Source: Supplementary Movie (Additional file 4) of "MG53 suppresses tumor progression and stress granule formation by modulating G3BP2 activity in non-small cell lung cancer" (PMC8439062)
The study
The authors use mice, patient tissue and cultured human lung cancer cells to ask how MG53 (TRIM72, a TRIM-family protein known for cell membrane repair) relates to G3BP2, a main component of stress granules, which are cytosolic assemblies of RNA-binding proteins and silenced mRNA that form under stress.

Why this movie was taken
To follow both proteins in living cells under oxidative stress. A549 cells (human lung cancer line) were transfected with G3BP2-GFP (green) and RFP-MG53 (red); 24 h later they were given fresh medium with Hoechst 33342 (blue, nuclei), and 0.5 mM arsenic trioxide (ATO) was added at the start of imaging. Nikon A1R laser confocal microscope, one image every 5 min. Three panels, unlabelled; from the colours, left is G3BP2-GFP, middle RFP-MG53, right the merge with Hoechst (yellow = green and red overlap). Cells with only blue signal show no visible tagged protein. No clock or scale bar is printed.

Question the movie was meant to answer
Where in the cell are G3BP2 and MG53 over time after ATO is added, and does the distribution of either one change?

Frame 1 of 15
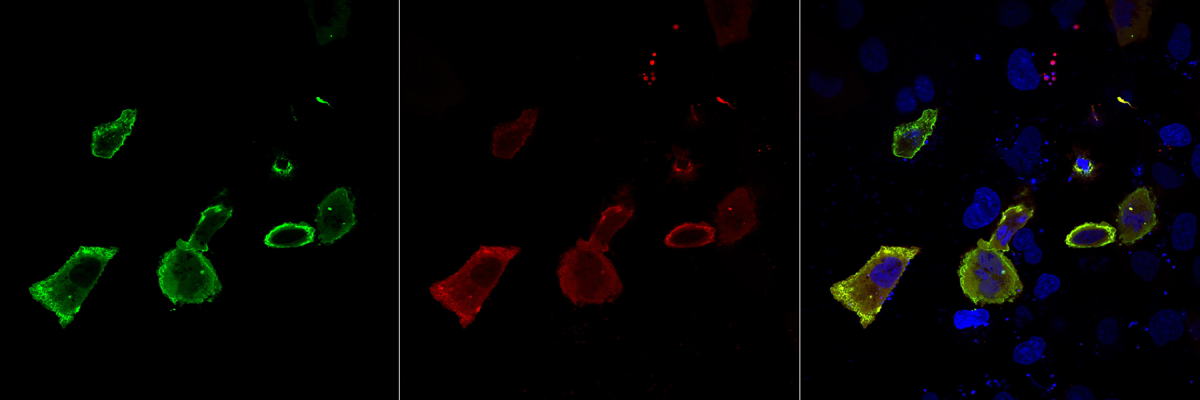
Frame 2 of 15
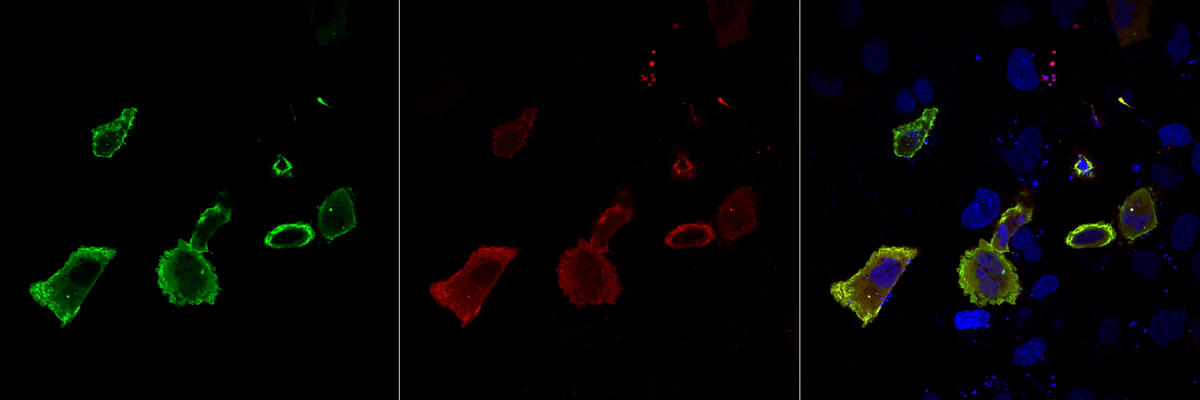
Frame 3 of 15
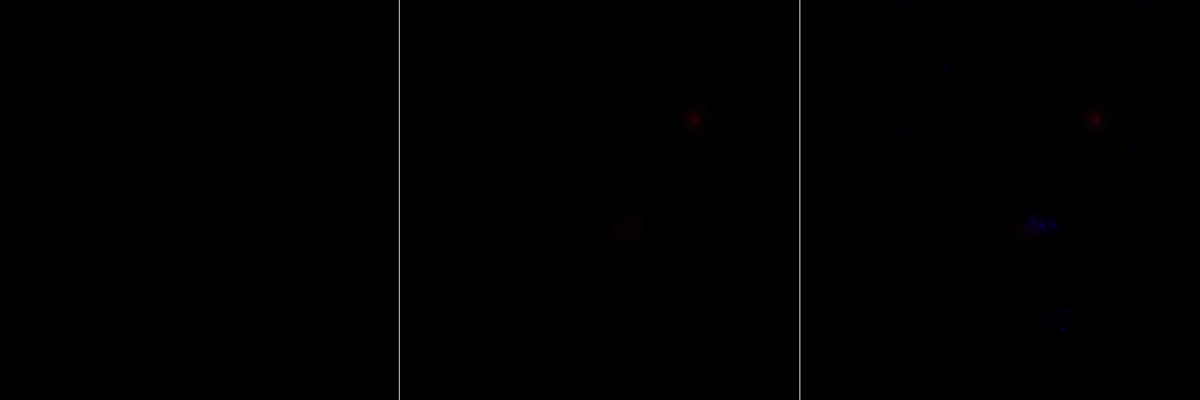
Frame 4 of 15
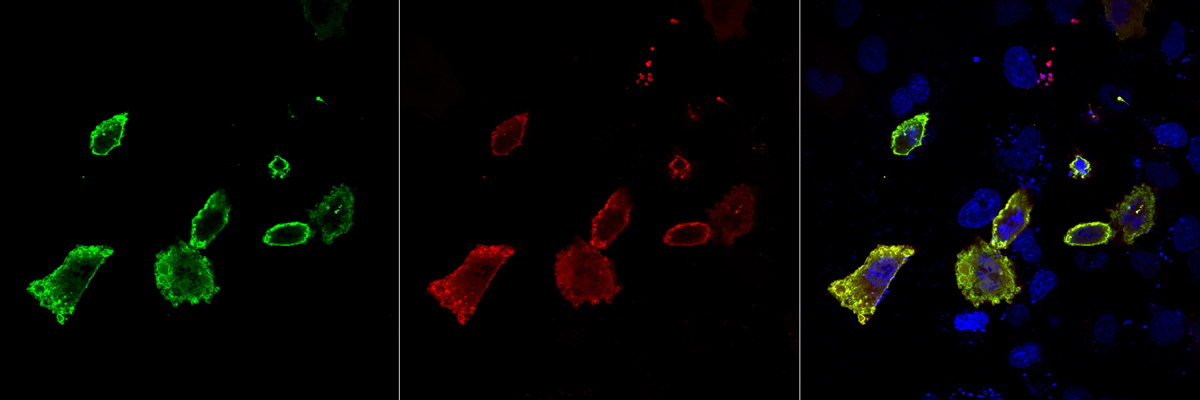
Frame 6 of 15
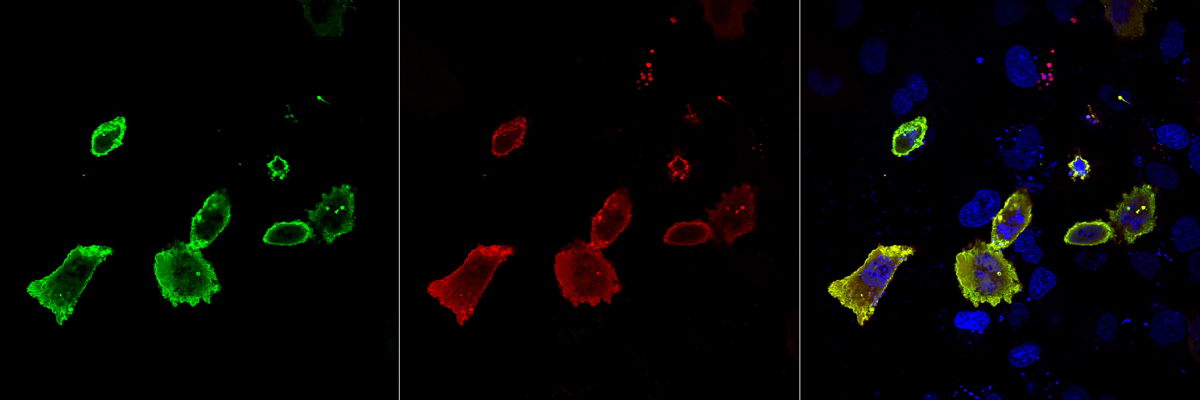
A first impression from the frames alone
The RNA-binding protein is more cortical than the membrane-repair protein. Frames show G3BP2 outlining edges, lobes and rings more strongly than MG53, while cell interiors are relatively MG53-rich. From known functions the reverse would be expected. The ratio difference argues against thickness alone, because extra cytoplasm at a fold should raise both alike. Inference: a G3BP2 pool may associate with cortical actin or membrane by a route other than MG53. Released free RFP or different optical sectioning in the two channels could mimic this.

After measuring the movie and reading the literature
Green rim excess is small after display correction
The stress-granule protein looks more concentrated at the edge than the membrane-repair protein in all six cells measured, but about two thirds of the typical difference goes when a dark cut-off in the green display is allowed for, and the roughly 10% left has no control to say whether it is biology or optics.

Two tests that would decide this cannot be run here: there are no unclipped raw images with a known detector offset, and no free GFP/RFP or membrane-marker control. All evidence is from one field and six cells, each co-expressing both proteins.

The reader saw G3BP2-GFP hug the cell edge more than RFP-MG53. On displayed pixels that is so in 69 of 69 cell-frames, median 1.28-fold, already at frame 1, so it is not an arsenic response. Colour compression does not cause it. A collapsed cell at frame 15 showed the reverse, 0.76.

Much of it is technical. Each cell's green follows nearly one curve of its red: zero until red reaches about 15-40, then linear, then saturated. Background green is exactly zero, and the fitted green offset is similar between cells and unrelated to green brightness. A raised green black level does this, dimming a weak interior and sparing a strong rim. Applying to each cell the offset found in the others lowers the median from 1.28 to 1.09 and at least halves the excess in 56 of 69 cell-frames. Counting pixels over nuclei, where red is relatively stronger, adds to the impression of MG53-rich interiors. In Fig. 3C the paper prints this field with higher green contrast, and the interiors fill in (by eye).

The artefact reading is not complete. The multinucleate cell, one the reader named, is halved in only 2 of 12 frames. A pure-offset simulation reaches the observed value in only 21 of 69. In cytoplasm alone the correction hardly matters (1.12 to 1.10). At equal red, rim pixels are 0.6-13.5% greener in 69 of 69, and re-registering the channels does not remove this; the test gives zero for offset alone and 7-19% for a planted 20% excess. A diffuse red pool or a thicker red optical section could explain it, since the red threshold also scales with red level (rho 0.65). So could a small cortical G3BP2 pool.

I favour the technical readings. Endogenous G3BP2 in A549 has no rim in the paper's stainings, other RNA-binding proteins are partly excluded from the cortex, and N-terminally tagged MG53 is normally found in cytosol as well as membrane. Nothing here tests attachment by a route other than MG53.

Seen: unequal display contrast plus a small rim residual in six cells. Untested: its cause. Why tagged G3BP2 shares MG53's rim pattern at all, when endogenous G3BP2 shows none, is the more interesting unanswered point.

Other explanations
1) Extra diffuse red (free RFP, RFP-MG53 in or over nuclei, thicker red optical section): about 30% as main cause, and a good candidate for the residual. For: nuc/cyt red exceeds green (frame 6: 0.61 vs 0.41 angular, 0.72 vs 0.48 multinucleate); red threshold scales with mean red (rho 0.65). Against: intercept nearly constant; lateral blur matching adds almost nothing. Axial section and free RFP untested. The pixels cannot cleanly separate this from a green offset. 
2) True extra cortical G3BP2 by an MG53-independent route: about 8%. For: residual at the rim in 69 of 69 cell-frames, median 2.6-8.2% per cell. Against: endogenous G3BP2 in A549 has no rim; all six cells co-express MG53, so independence is untestable. 
3) Crosstalk, cleaved tag or mislabelled channel: about 5%. For: near-identical patterns (monotone curve explains 92-97% of variance on average), unlike endogenous G3BP2. Against: slope varies 1.4-3.5, red-only puncta. 
4) Misregistration: about 2%. For: residual uneven around cells, e.g. angular left/right 11/2. Against: new shift search left the residual unchanged in 69 of 69. 
5) Chroma subsampling: not the cause.

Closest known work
PMC8439062 (source, opened in passages): same cells and field; co-localization reported, not the rim ratio. 
Nearest other paper opened, PMC6084962: turboGFP:MG53 is on the membrane and in the cytosol of HeLa cells, MG53:turboGFP purely cytosolic. Same: N-terminal-tagged MG53 with interior signal. Differs: HeLa, no G3BP2. It makes MG53-rich interiors unsurprising. 
PMC9390997 (opened): several RNA-binding proteins partly EXCLUDED from the actin cortex, opposite in direction; A3G and Gag, HeLa/U2OS, 100-200 nm scale, G3BP2 not found in the passages read. 
PMC3335008 (opened in passages): PKC-alpha binds G3BP2; no cortical pool in the passages read. 
PMC2478660 (abstract opening only): FET proteins and cell spreading. 
Left as new: only the small green rim residual in six cells, of unknown cause. Searches gave no cortical G3BP2 precedent, which is not proof of absence.

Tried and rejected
Luma versus RGB (no change). Excluding nuclei (ratio falls, 65 of 66 still above 1). Blur matching (negligible gain). Offset correction k = 20, 35, 50 was partly circular; replaced by leave-one-cell-out offset. Misregistration as source of the residual: suggested by asymmetry in a check, rejected by the shift search in a check. Pure offset as complete explanation: rejected, 21 of 69. Fixed green offset versus red pool: both leave a trace. Synthetic negative and positive controls for the residual test. An ATO effect: not claimed, the difference is already present at frame 1.

